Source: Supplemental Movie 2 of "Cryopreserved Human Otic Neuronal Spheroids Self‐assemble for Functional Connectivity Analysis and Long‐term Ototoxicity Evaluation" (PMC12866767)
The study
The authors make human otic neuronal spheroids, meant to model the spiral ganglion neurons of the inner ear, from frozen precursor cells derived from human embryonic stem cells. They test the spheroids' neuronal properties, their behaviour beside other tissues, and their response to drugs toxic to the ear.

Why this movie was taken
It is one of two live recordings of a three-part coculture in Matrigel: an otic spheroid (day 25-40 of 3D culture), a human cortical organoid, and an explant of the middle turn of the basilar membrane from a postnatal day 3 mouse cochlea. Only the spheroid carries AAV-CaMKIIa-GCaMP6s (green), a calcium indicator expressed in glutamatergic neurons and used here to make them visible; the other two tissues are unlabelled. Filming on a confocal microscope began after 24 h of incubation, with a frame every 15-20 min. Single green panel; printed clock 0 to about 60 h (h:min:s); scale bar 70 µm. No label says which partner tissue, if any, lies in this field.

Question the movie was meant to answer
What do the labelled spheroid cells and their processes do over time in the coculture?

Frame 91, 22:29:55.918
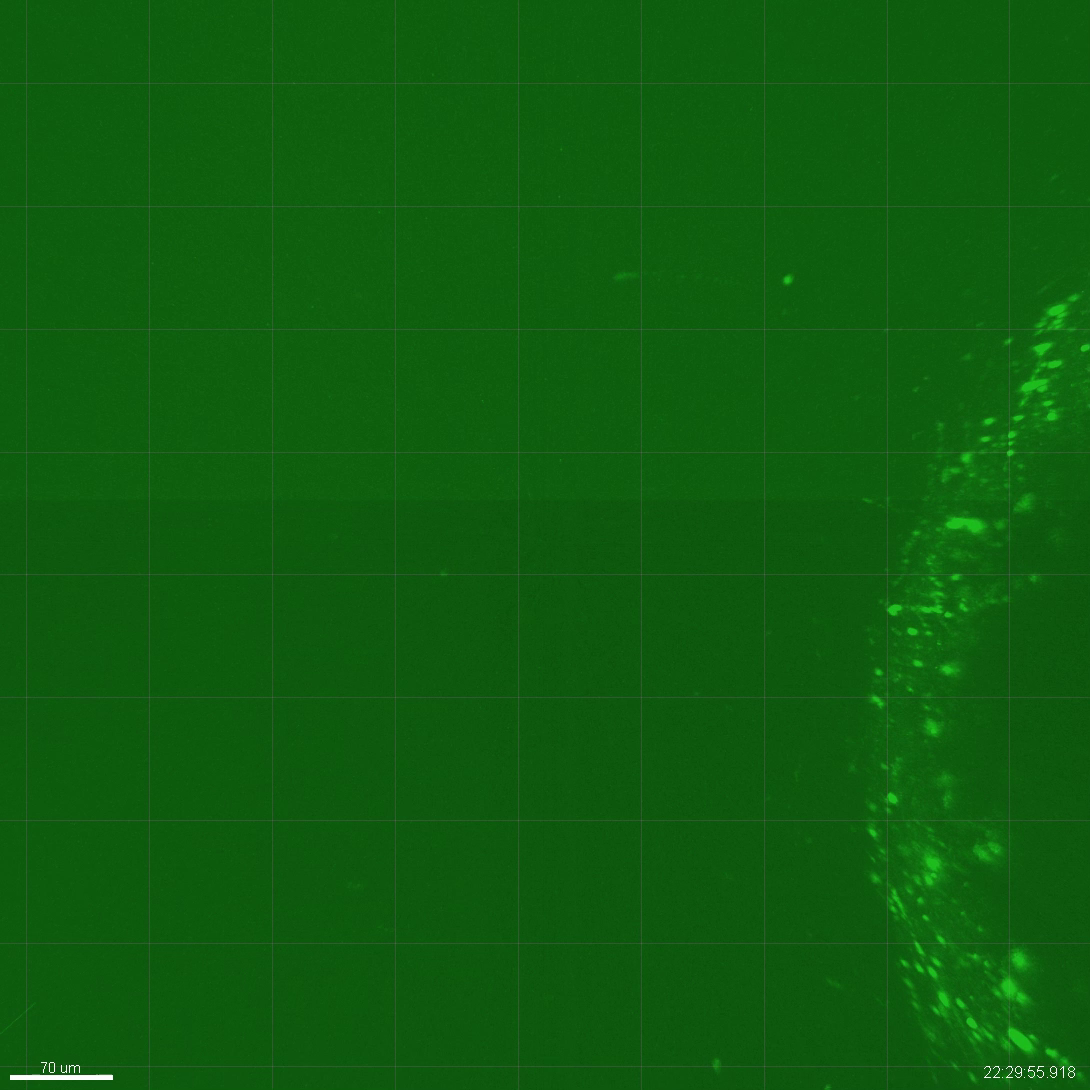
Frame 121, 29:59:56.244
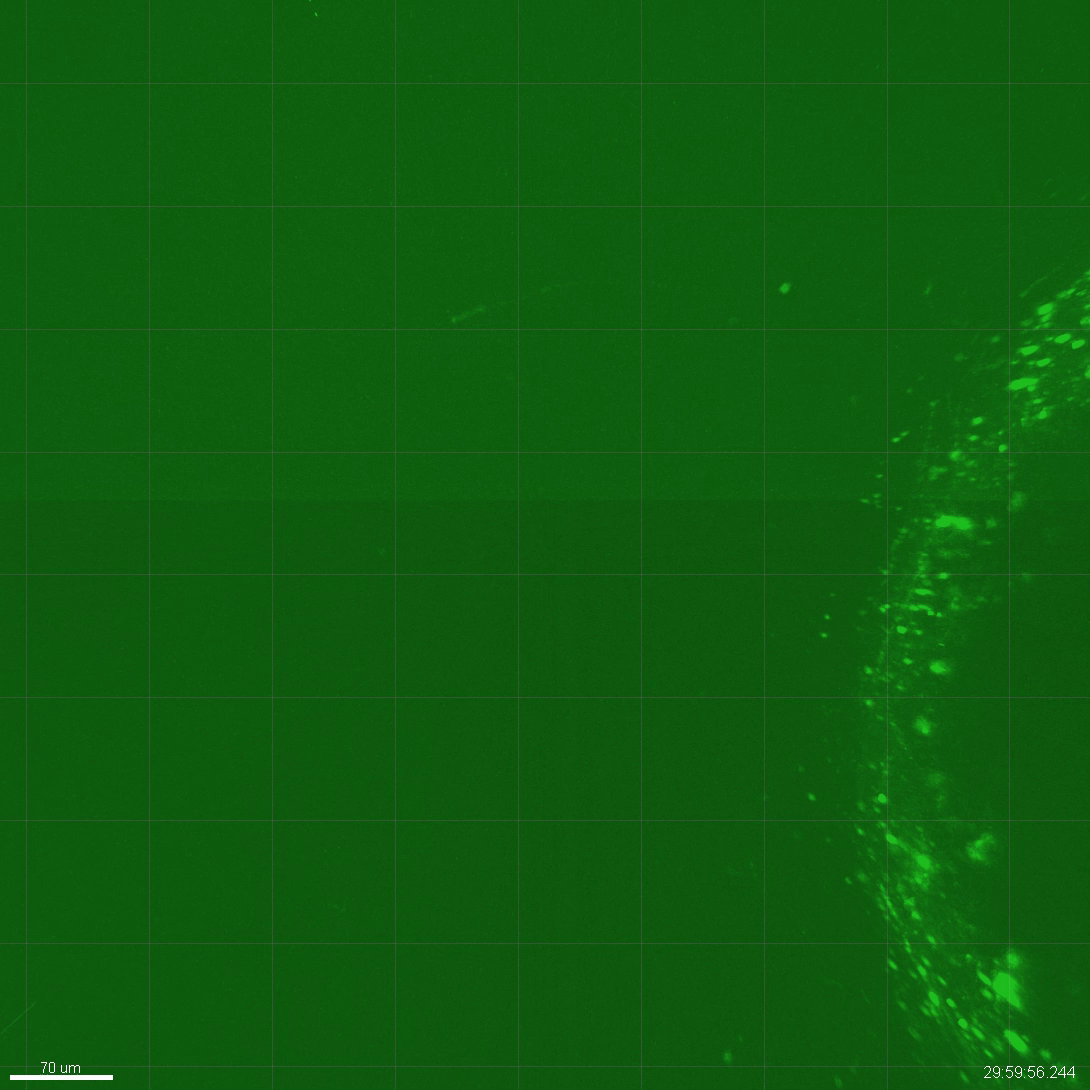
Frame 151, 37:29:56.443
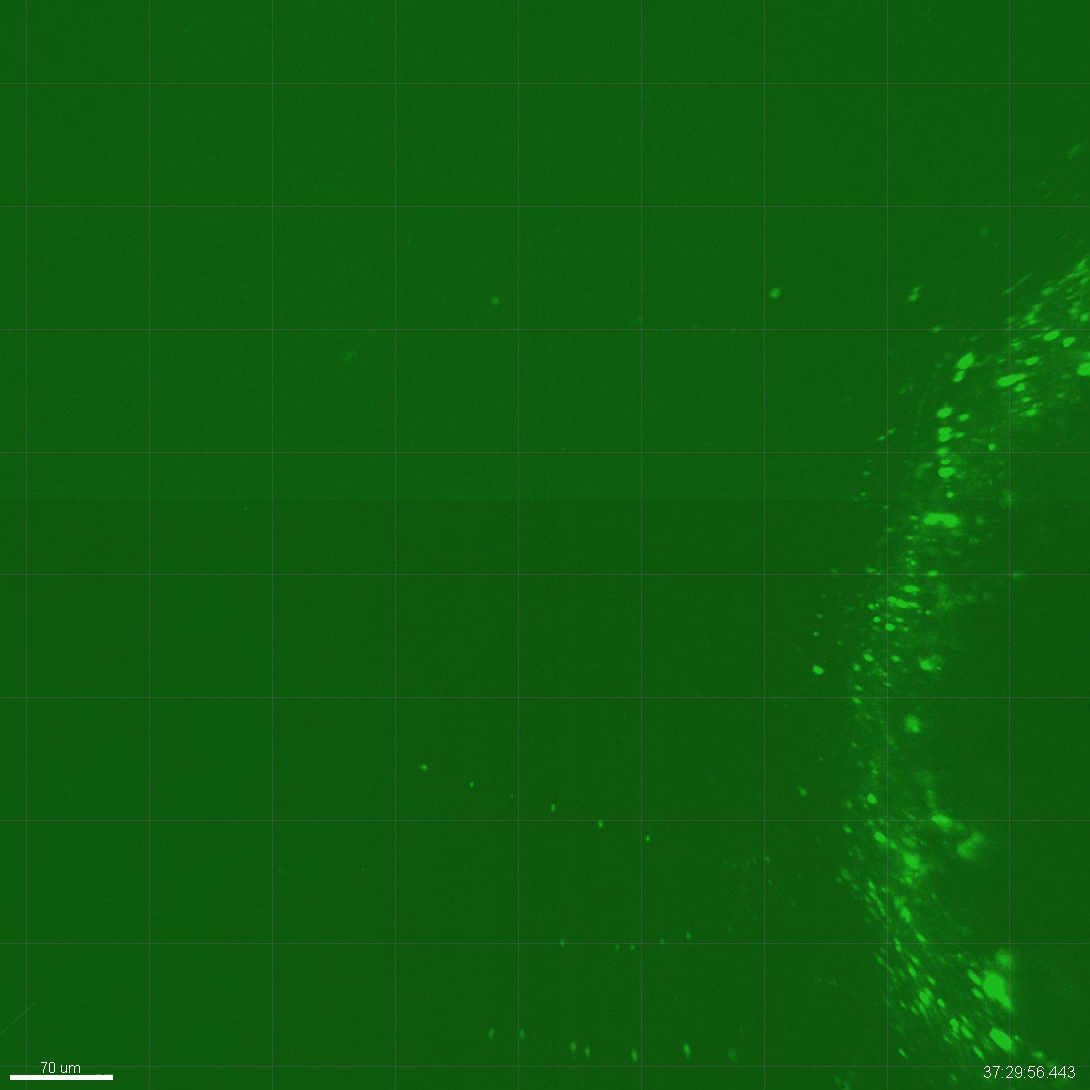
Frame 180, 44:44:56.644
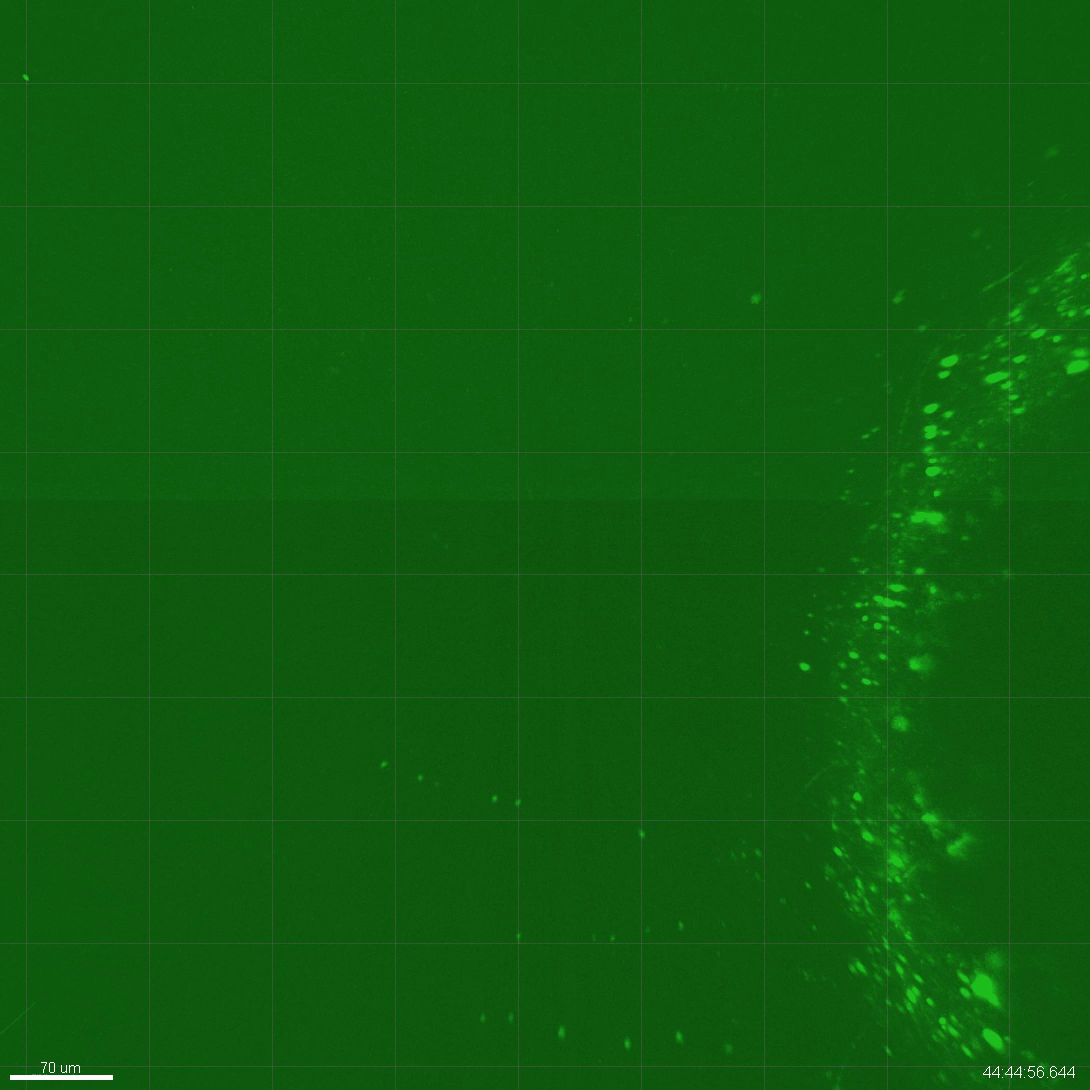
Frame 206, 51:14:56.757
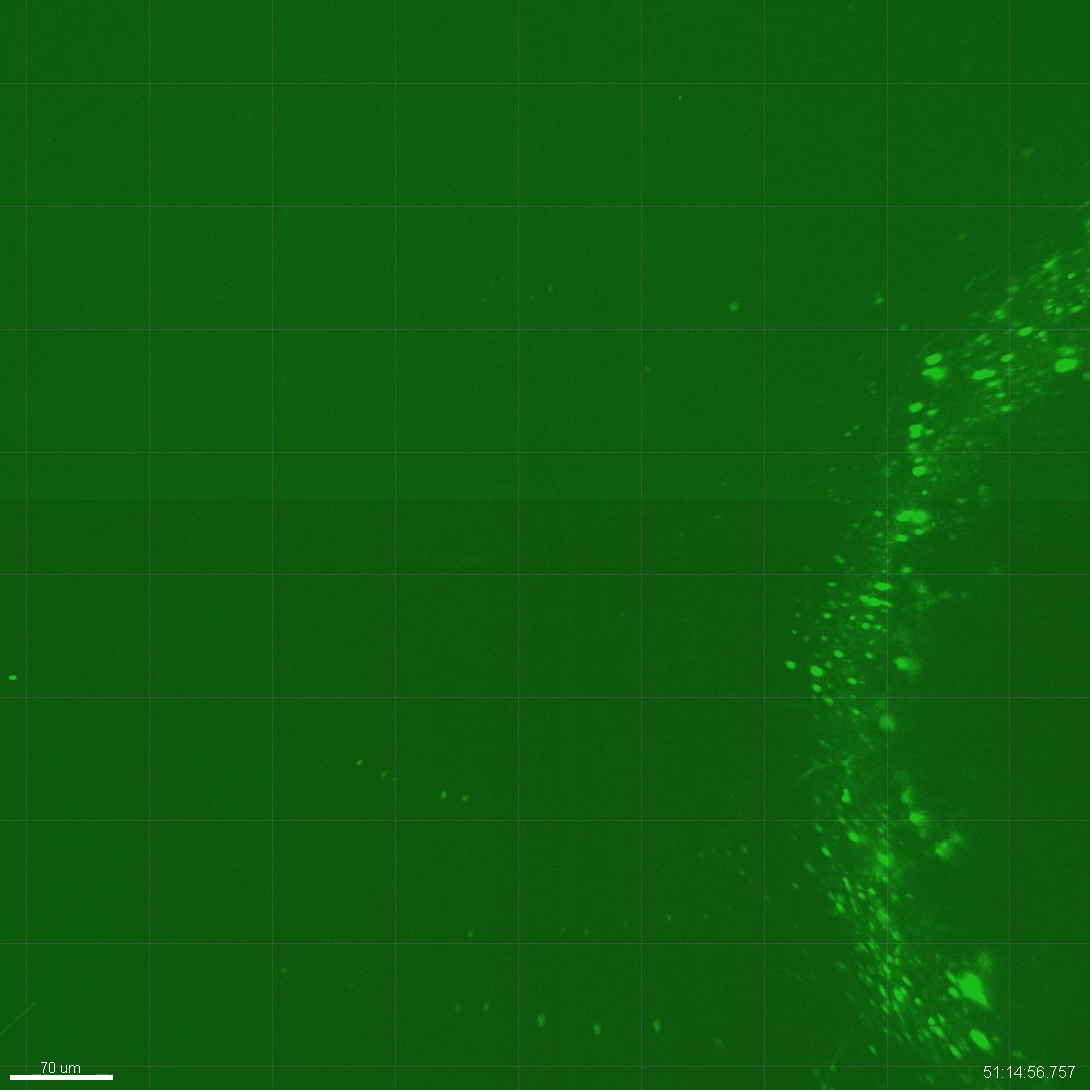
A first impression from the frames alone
Brighten-then-bead events cluster in time across processes far apart. Seen: by the note times, about five brightening or beading events fall within 32.25-35.5 h (lowest gel row 32.25 h, upper-rim process 33 h, strand outside the middle rim 33.25 h, middle row 33.75 h, uppermost row from 35.5 h). Some sites are several hundred µm apart. A second group follows at about 54.5-58.25 h (middle-rim patch, forked beads, rim strands, upper gel row). Only scattered events occur between. Inference: independent random degeneration would not obviously bunch like this. A shared trigger such as a medium or temperature disturbance, accumulated light dose, network overexcitation, or loss of a trophic source could synchronise breakdown. Branches of one neuron could also fail together. The event number is small and visibility depends on focus, so clustering is not proven.

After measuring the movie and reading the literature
Nerve fibres light up, bead; synchrony not shown
Thin fibres of lab-grown human ear neurons really do brighten suddenly and turn into rows of beads, and several did so at around 32-36 hours, but two of three clear cases in the tissue rim fell at other times, so a shared trigger is not shown; what is left of the cluster is three neighbouring bead rows in the gel.

What was not tested comes first: I ran no injected-cluster power test, had no blind scorer, and there is no second label or instrument log. The statistics exclude only strong synchrony.

The first reader saw several processes brighten and bead at about 32-35.5 h, far apart, and asked about a shared trigger. The events are real. At 33.0 h a rim process about 100 µm long goes from dark to bright in one 15-minute step, stays continuous for about an hour, then becomes beads that last for hours. Bead rows appear in the gel at 32.25 and 33.75 h, and a third fills in from its far end from 35.5 h. Older beads and the background do not change, so focus or display is unlikely.

The timing claim is weaker. With one rule over the whole film, 6 of 9 large brightenings lie outside the window. Of 9 large events viewed, 3 are clear process-then-beads cases, and 2 of those 3 are at 21.5 and 47.25 h. Of 79 sites, 8 begin in frames 130-143 where 4.75 are expected, and short-window scans are null. A hand list of 16 is nominally clustered (p 0.017 at 3.5 h; 0.09 at 3.25 h), but counting the three gel rows once removes it (p 0.35).

Some measurements go the other way. Frames 121-160 hold 24 of 79 sites, where about 13-14 fit an even rate. Gel units alone give p 0.04. The companion movie has a mild excess in the same window at lenient cuts (11 against 6.5, p 0.03), not strict ones (p 0.15-0.34). Each gel row starts 0-1 frames after a small field jump.

The companion was probably filmed in the same session (field jumps match at zero lag, r 0.67-0.69). Its 64 sites are spread through 38 h, and about 2 of 16 viewed are clear process-then-beads cases. Events do not coincide across movies overall (86 pairs against 90.8), nor do onsets in general follow jumps (18 against 13.0, p 0.13).

The best account, at about 0.55, is failure of individual processes at their own times, like the calcium rise before break-up in single injured mouse axons (PMC8612704). Calcium entry, degeneration and cause are inferred. Branches of one neuron, local spread (compare PMC7508847) or a weak shared influence remain possible. The paper uses the movies only for outgrowth, and Figure 6b stops at 12 h.

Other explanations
1. Local dependence of the three gel rows: branches of one neuron, or neighbour-to-neighbour spread (about 0.25). FOR: rows at y about 1055, 947 and 770-880 px start at 32.25, 33.75 and 35.5 h, in spatial order; merging them removes the cluster (p 0.35). AGAINST: only 3 rows, and a monotonic order arises by chance one time in three; parent cells unseen.
2. Shared weak trigger (light dose, medium, temperature, stage jump) (about 0.15). FOR: raised rate at 30-40 h, 24 of 79; companion 11 against 6.5, p 0.03; gel rows 1, 1 and 0 frames after jumps of about 1.5 µm. AGAINST: onsets 0-1 frames after a jump 18 of 79 against 13.0, p 0.13, and 4 of 24 against 4.0 at a larger cut; no global brightness step; no overall co-timing.
3. Focus, or already beaded processes entering view (about 0.05). FOR: the lowest and middle gel rows are already beaded when first seen. AGAINST: old beads unchanged; f87 and f133 are continuous first, then bead in place.
4. Network overexcitation: brightness lasts hours and most other cells do not brighten together; not testable at 15-min sampling.

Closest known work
Nearest: PMC8612704 (opened, passages): cultured mouse DRG axons with GCaMP6 after laser axotomy; abrupt lasting calcium rise precedes fragmentation, and absolute timing varies dramatically among axons. Same: abrupt GCaMP rise then break-up, varied timing. Differs: injury, mouse, second structural label.
PMC549193 (opened, passages): Wallerian degeneration in mouse nerve is abrupt, asynchronous between axons and a rapid wave along each. Differs: cut or crush, no calcium.
PMC7508847 (opened, passages): calcium-rich axonal spheroids rupture and release material that promotes degeneration of other axons; could explain neighbour spread. Differs: injured or trophically deprived mouse sympathetic axons.
PMC8973397 (opened, abstract passage): calcium rise just before fragmentation after DRG axotomy.
PMC6399429 (abstract only): calcium entry in NGF-withdrawal degeneration. PMC8968745 (abstract only): otic organoid drug neuropathy.
Left as new: only the setting, undamaged-by-design human otic neurites in gel, with bead timing over 60 h; no such report appeared in the searches made.

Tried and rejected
Global focus or brightness step at f130-133: none found. Codec keyframe origin: coincides only with f133. Cross-movie co-timing: null overall; for the six largest main events 5 of 6 matched within 0.3 h at the lenient companion cut (p 0.02), but p 0.13-0.48 at the other settings for those events, so treated as multiplicity. Background flicker between movies: uninformative, maximum r 0.18. Field jumps as trigger: 18 of 79 against 13.0, p 0.13. Blob counts in crowded rim boxes: a clear continuous-to-beaded change only for f133; f87 14 to 19, f190 and f63 not informative, so beading in f87 and f190 rests on the images. Movie 1 is resampled to 480 frames from about 15-min steps, so its times are good to about 0.25 h.

